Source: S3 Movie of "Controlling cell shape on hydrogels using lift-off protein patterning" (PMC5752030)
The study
The authors pattern extracellular matrix protein on soft polyacrylamide gels in two ways, photoresist lift-off and microcontact printing (stamping protein with a PDMS stamp), compare the patterns, and film MDCK dog kidney epithelial cells on them.

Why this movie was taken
It shows single cells on microcontact-printed gels; companion movies show cell pairs and lift-off gels. The gels are 25 kPa, printed with square frames of collagen I mixed with Alexa Fluor 568-labelled gelatin. Cells were seeded 16 hours before imaging. Three separate acquisitions are shown, apparently one per row. The columns are not labelled; following the caption order they are, left to right, gelatin (the protein pattern), phase contrast (cell outline) and LifeAct-GFP (actin structures). Widefield microscope, 40x air objective. One frame every 5 min, printed clock 0 to 70 min. Scale bar 45 µm.

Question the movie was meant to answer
What do the outline and the actin of a single cell on a printed frame look like over time, and how do they relate to the protein pattern?

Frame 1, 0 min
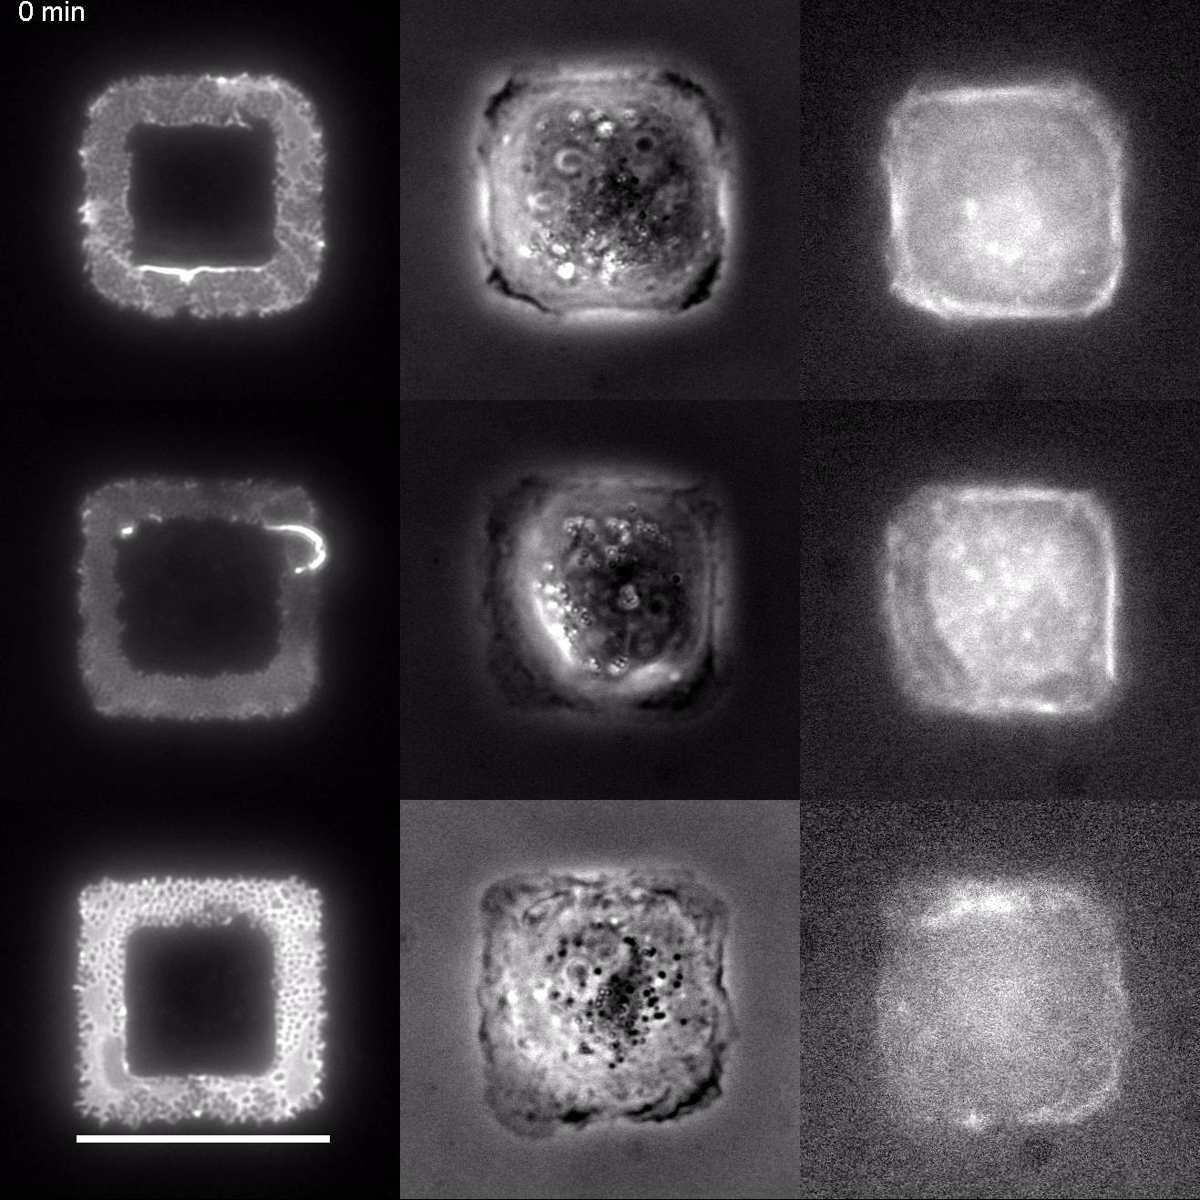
Each MDCK cell here is held on an adhesive island: integrins can grip the printed collagen I and gelatin, while bare polyacrylamide offers them almost nothing to bind. In other adherent cells, integrin adhesions anchor actin bundles that myosin II pulls on, and a 25 kPa gel is stiff enough to sustain that tension. The movie asks whether a single cell's outline and actin keep to the frame over 70 min.

Sixteen hours after seeding, all three cells have spread to the outer border of their squares, roughly 45 µm across, and roof over the protein-free centre. The top cell has LifeAct-rich bands along its sides, probably contractile bundles anchored near the corners, where thin, phase-dark lamellae lie. The middle cell keeps its thick body off-centre, leaving a thin lamella on two sides, and its strongest actin band runs along the side nearest the body. The bottom cell looks flatter, with a ragged, ruffle-like margin and vesicles around its centre; its LifeAct is faint, probably from low expression, with a brighter patch at one edge. The diffuse central LifeAct signal partly reflects cell thickness in widefield.

The printed protein is uneven, pitted under the bottom cell and gathered into bright strands under the other two, so the cells may not have uniform anchorage.

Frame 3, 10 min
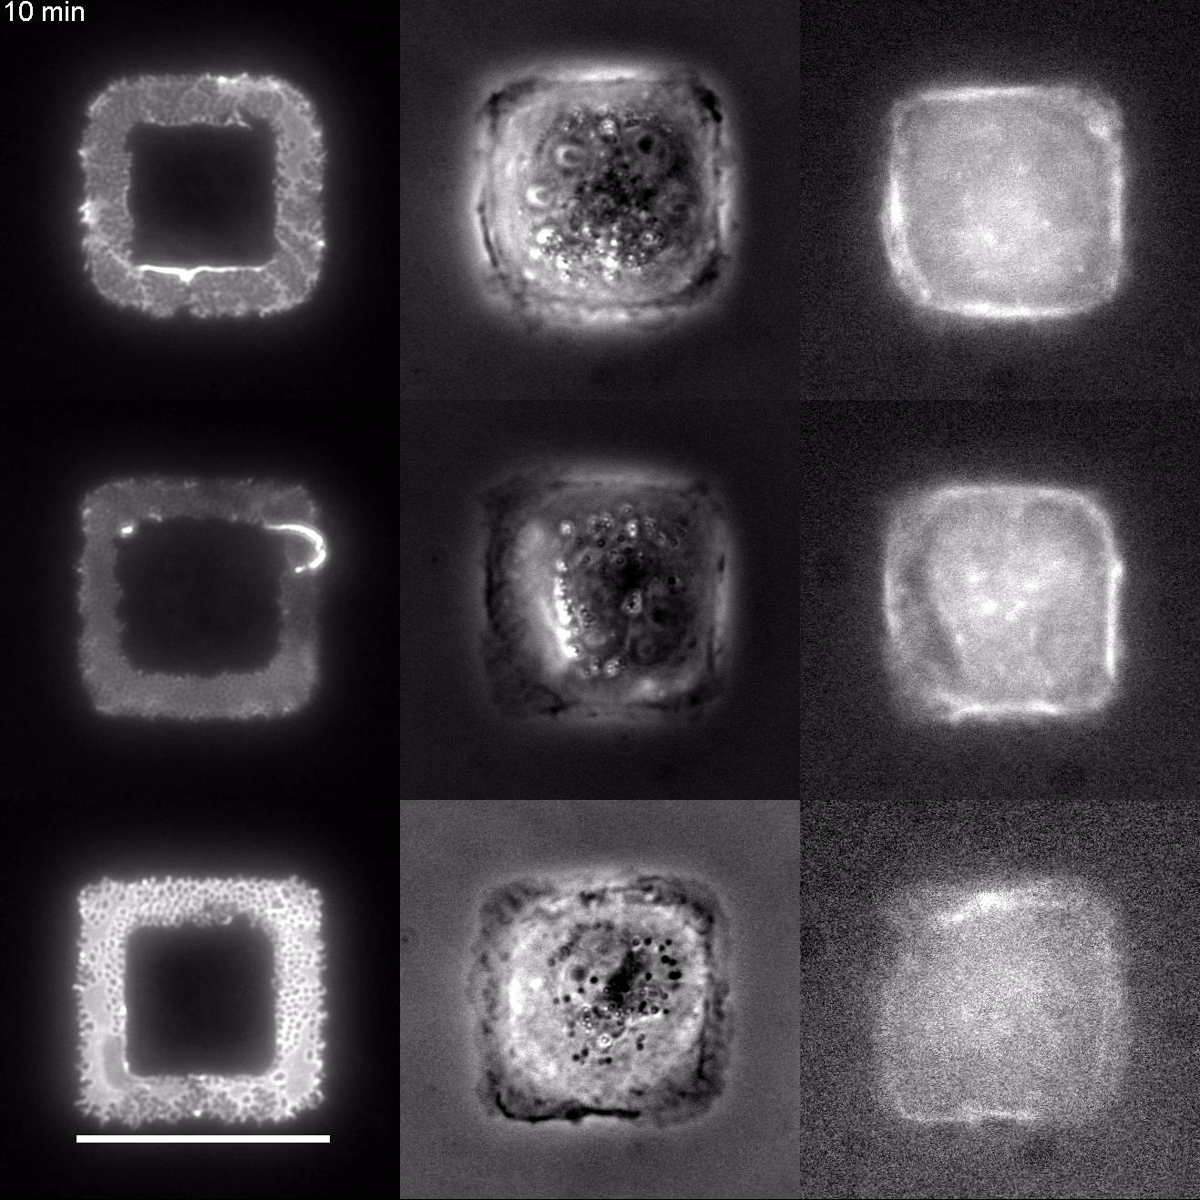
Over these 10 min, the three cells rework their margins without leaving their frames. Dark folds come and go within 5 min, probably ruffles: branched actin pushes the membrane out and, with little ligand beyond the print, it lifts and folds back, as described for fibroblasts on printed squares (PMC3237434). In the top cell the lower corner folds fade as one appears along the left side, while the upper right corner keeps a fold with matching LifeAct, so the phase-dark corners I called thin lamellae are more likely ruffles. The bottom cell's folds fade from its right and lower right margins, and a sharp one appears along the lower left edge by 10 min, matched by a LifeAct line.

The side bands are steadier. The top cell keeps all four, and the middle cell keeps its strongest band while the one along its lower edge sharpens, perhaps through bundling under tension. Its thick lower rim also begins to flatten, and more LifeAct enters its left-hand corners, so this cell is still spreading. That fits long-lived, anchored cables beside short-lived protrusions, though myosin and adhesions are not labelled.

The printed protein keeps its texture, and its corners shift by less than 0.2 µm, so no large change in the cells' pull shows yet.

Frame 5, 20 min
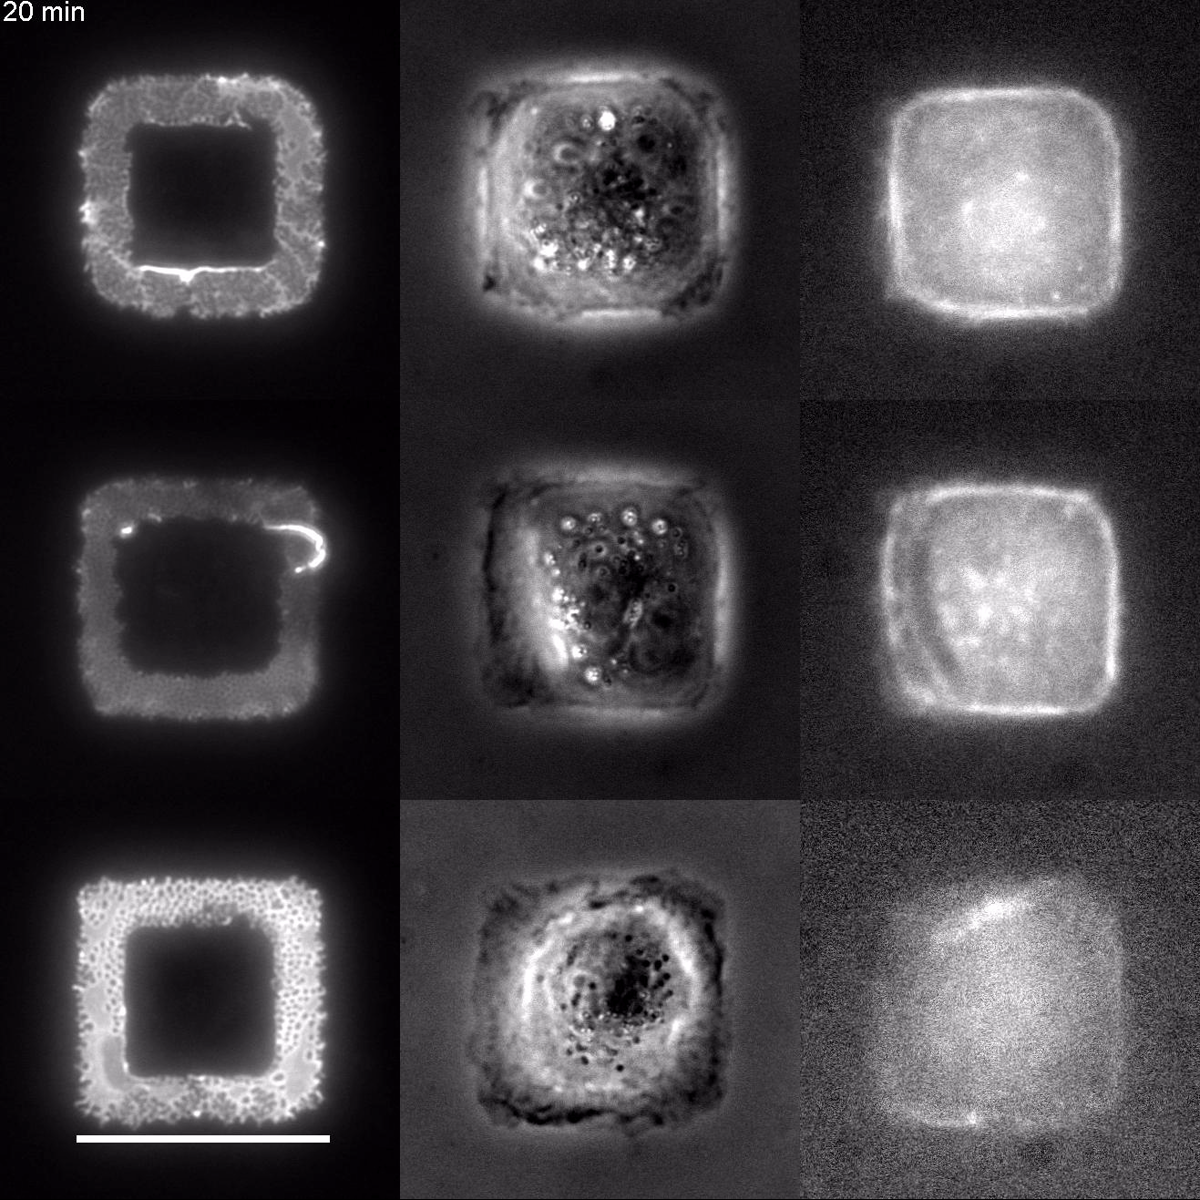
The bottom cell draws its thick body inward while most of its margin holds. Its phase-bright body loses about a seventh of its area and tightens around the clustering vesicles, leaving a broader, thinner skirt with ruffles. The upper left corner is the exception: LifeAct there halves and its edge retreats about 2 µm, though phase-dark membrane still marks the corner. The printed corner beneath moves outward by about 0.15 µm, as a soft gel would if the pull on it weakened. Its upper LifeAct band swings inward and now crosses obliquely, cutting off this corner, perhaps as a contractile edge. Cortical actomyosin contraction could gather the body this way while adhesions elsewhere hold.

The middle cell finishes spreading over its lower side: the thick lower rim disappears by 15 min and the body reaches the lower edge of the frame. It keeps its left lamella between an edge band and a fainter inner arc bordering the body.

In the top and middle cells, LifeAct evens out into a nearly continuous peripheral ring, rounded at the corners, though a small focus shift may contribute to its sharpness. The top cell's folds return to the corners, outside this ring, as its sides clear. Fibroblasts on square islands also protrude mainly from corners (PMC3237434).

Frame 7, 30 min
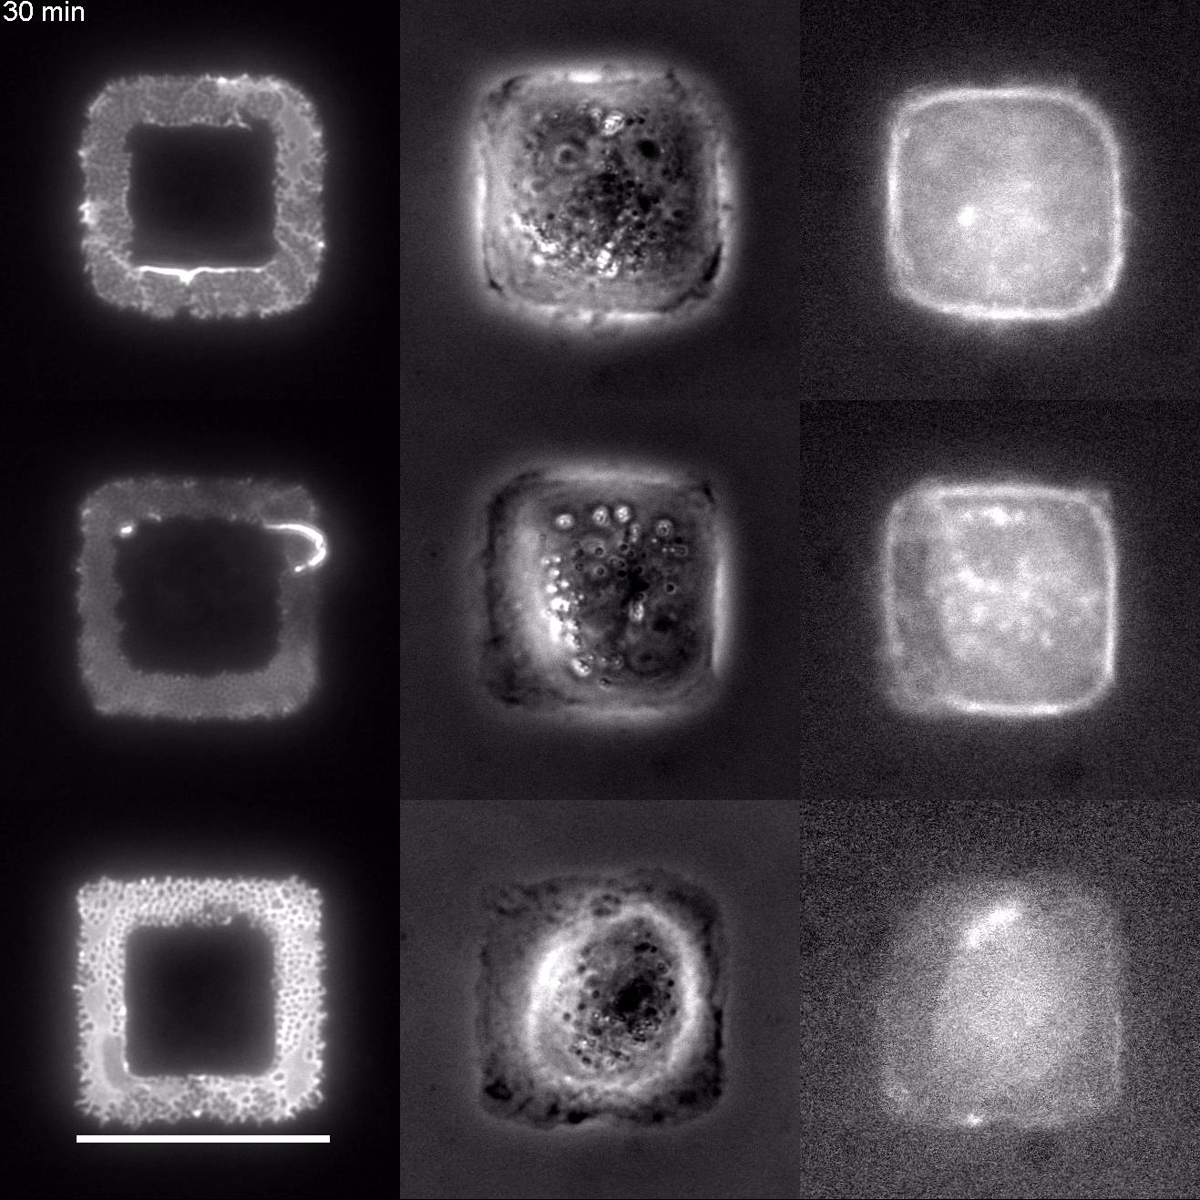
The bottom cell keeps contracting its body, and its actin leaves one corner. In both steps the phase-bright rim narrows, going from a broad ring to a tall, sharply bounded oval, and diffuse LifeAct concentrates over it, as expected if the body thickens. LifeAct at the upper left corner drops close to background by 25 min, while the two lower corners keep theirs. Phase-dark streaks still outline the vacated corner, so thin membrane or retraction fibres probably remain there. The printed corner moves outward another 0.15 µm, mostly by 25 min, consistent with a weakening local pull. The oblique LifeAct band shortens and moves inward with the body's upper left rim, so I now favour cortical actin gathering along that retreating edge.

The middle cell loses actin order in its lamella: the inner arc fades and the left edge and lower left corner blur, while the right and lower bands persist. This suggests local bundle disassembly. Its ring starts to draw in at the lower right corner, by about 1 µm. LifeAct spots strengthen above the centre and near the upper side, possibly apical microvilli clusters.

The top cell's ring stays continuous and rounds further at the upper right, as tension in a loop would produce, and folds persist at the lower right corner.

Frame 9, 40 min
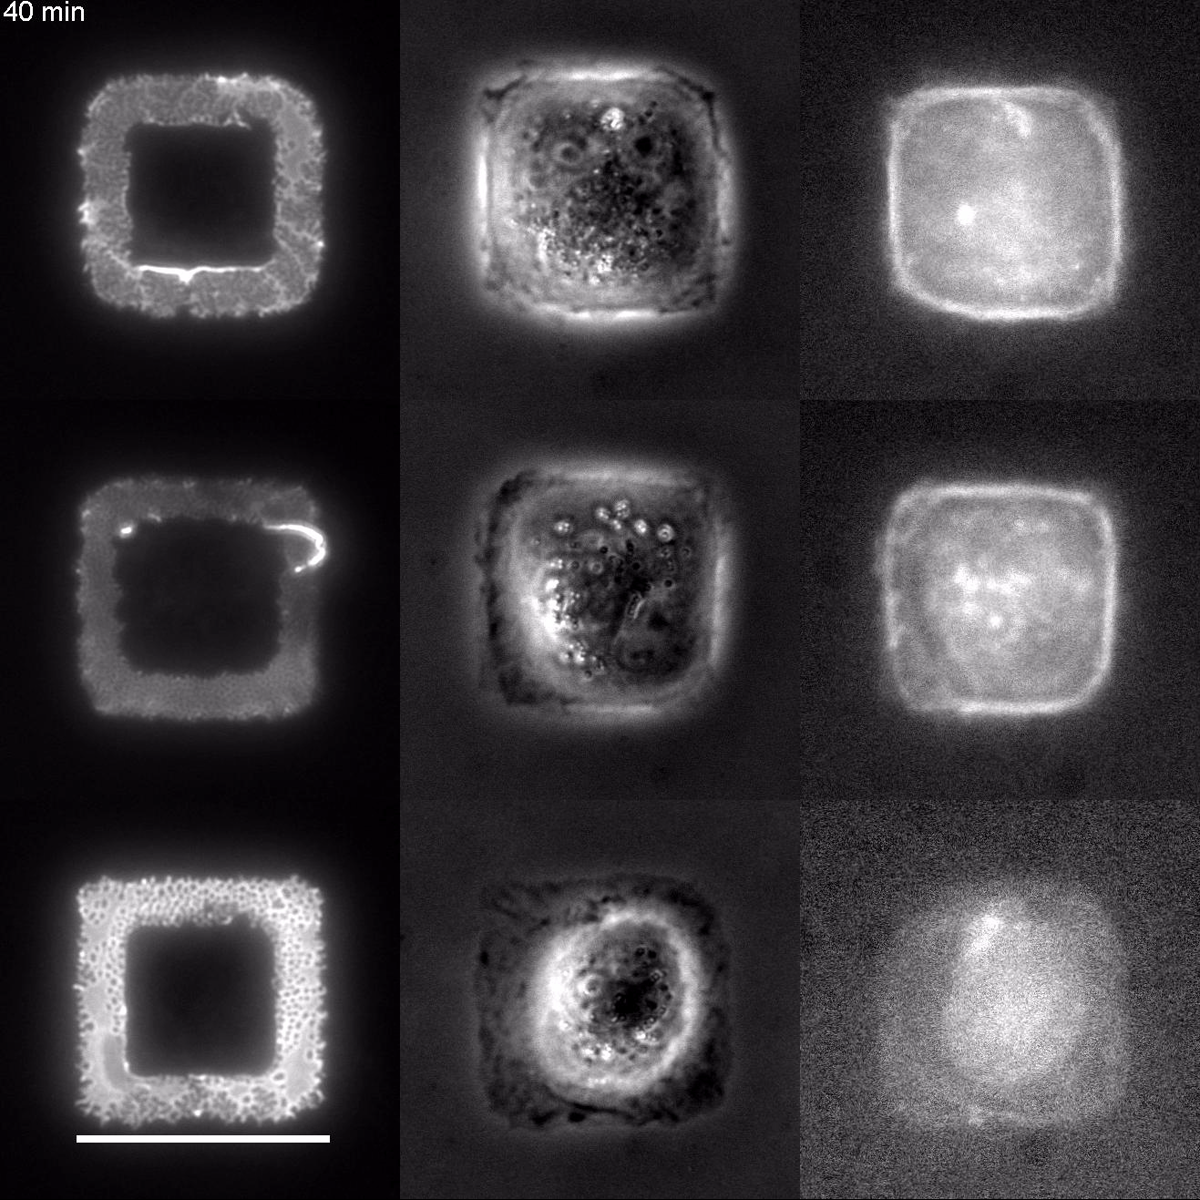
The bottom cell keeps gathering its body. Over both steps its phase-bright rim closes from a tall oval towards a smaller, rounder shape, losing about a tenth of its area, and the diffuse LifeAct shrinks with it. Its oblique band becomes a short, steeper patch still riding on the body's upper left rim, supporting cortical actin that moves with the body. LifeAct still fills the lower skirt, but only phase-dark residue marks the upper left corner, and the upper right corner begins to dim.

The middle cell rebuilds actin order in its lamella: the left edge and lower left corner sharpen and a faint inner arc reappears, so the loss I noted was temporary, through bundle turnover or partly focus. Its lower right corner rounds further as the ring draws in another 1.5 µm. The print beneath that corner moves outward by about 0.2 µm, mostly between 35 and 40 min, suggesting that the cell is now pulling on it less. LifeAct spots shift within minutes, ending clustered near the centre, compatible with mobile apical actin.

The top cell's ring persists as folds occupy several corners. By 40 min a short LifeAct streak appears just inside its upper side, over a phase-bright vesicle; perhaps actin around an endocytic vesicle or a dorsal ruffle.

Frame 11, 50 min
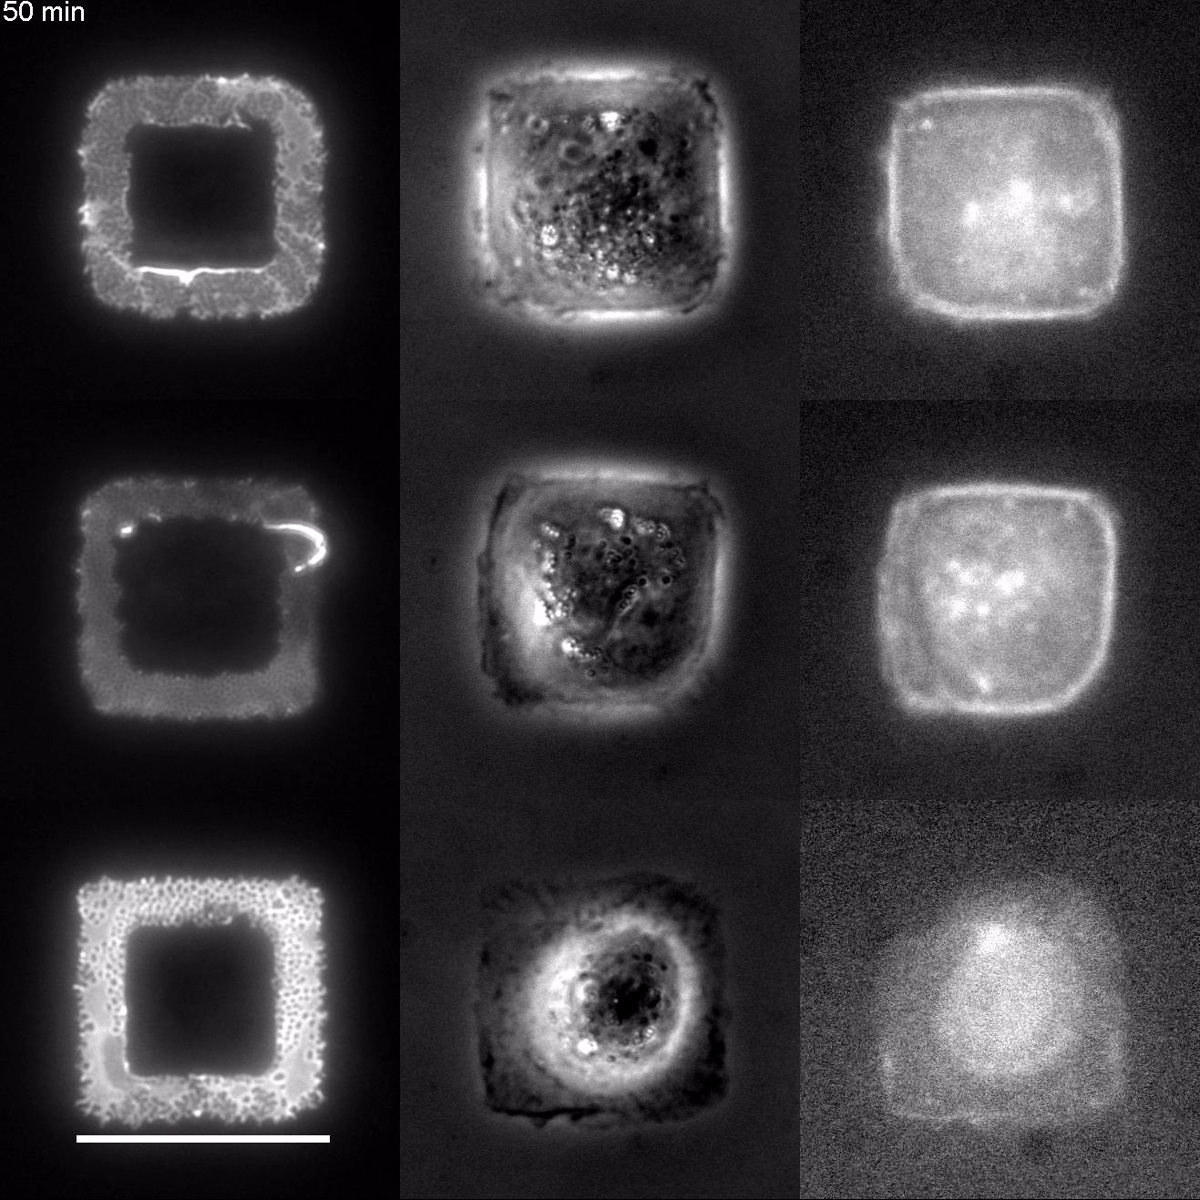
The middle cell gives up more of its lower right corner. Its LifeAct ring draws in by about 1.5 µm and now curves broadly inside the printed corner, while the print beneath moves outward by about 0.35 µm, as expected when a stretched gel is released. The print therefore reports a falling local pull as the edge leaves. On the opposite side the left lamella persists: its edge bulges slightly, a dark fold lengthens along it, and the thick body shifts about 1 µm towards it, so the cell may be repolarising that way. The inner LifeAct arc remains beside the body.

The bottom cell's body contraction slows: its phase-bright rim becomes only slightly smaller and rounder. Its upper LifeAct patch shortens into a compact spot at the body's edge, consistent with cortical actin condensing there. LifeAct retreats from the whole upper margin, leaving faint phase-dark streaks over both upper corners. By 50 min it still picks out the skirt's lower margin and lower left side, beside a sharp dark fold, so that anchored side is still assembling or folding actin.

The top cell loses its LifeAct streak within 5 min, although the vesicle beneath remains, favouring a brief dorsal ruffle over a vesicle coat. Central LifeAct patches then strengthen by 50 min, perhaps apical actin clusters, while its peripheral ring holds.

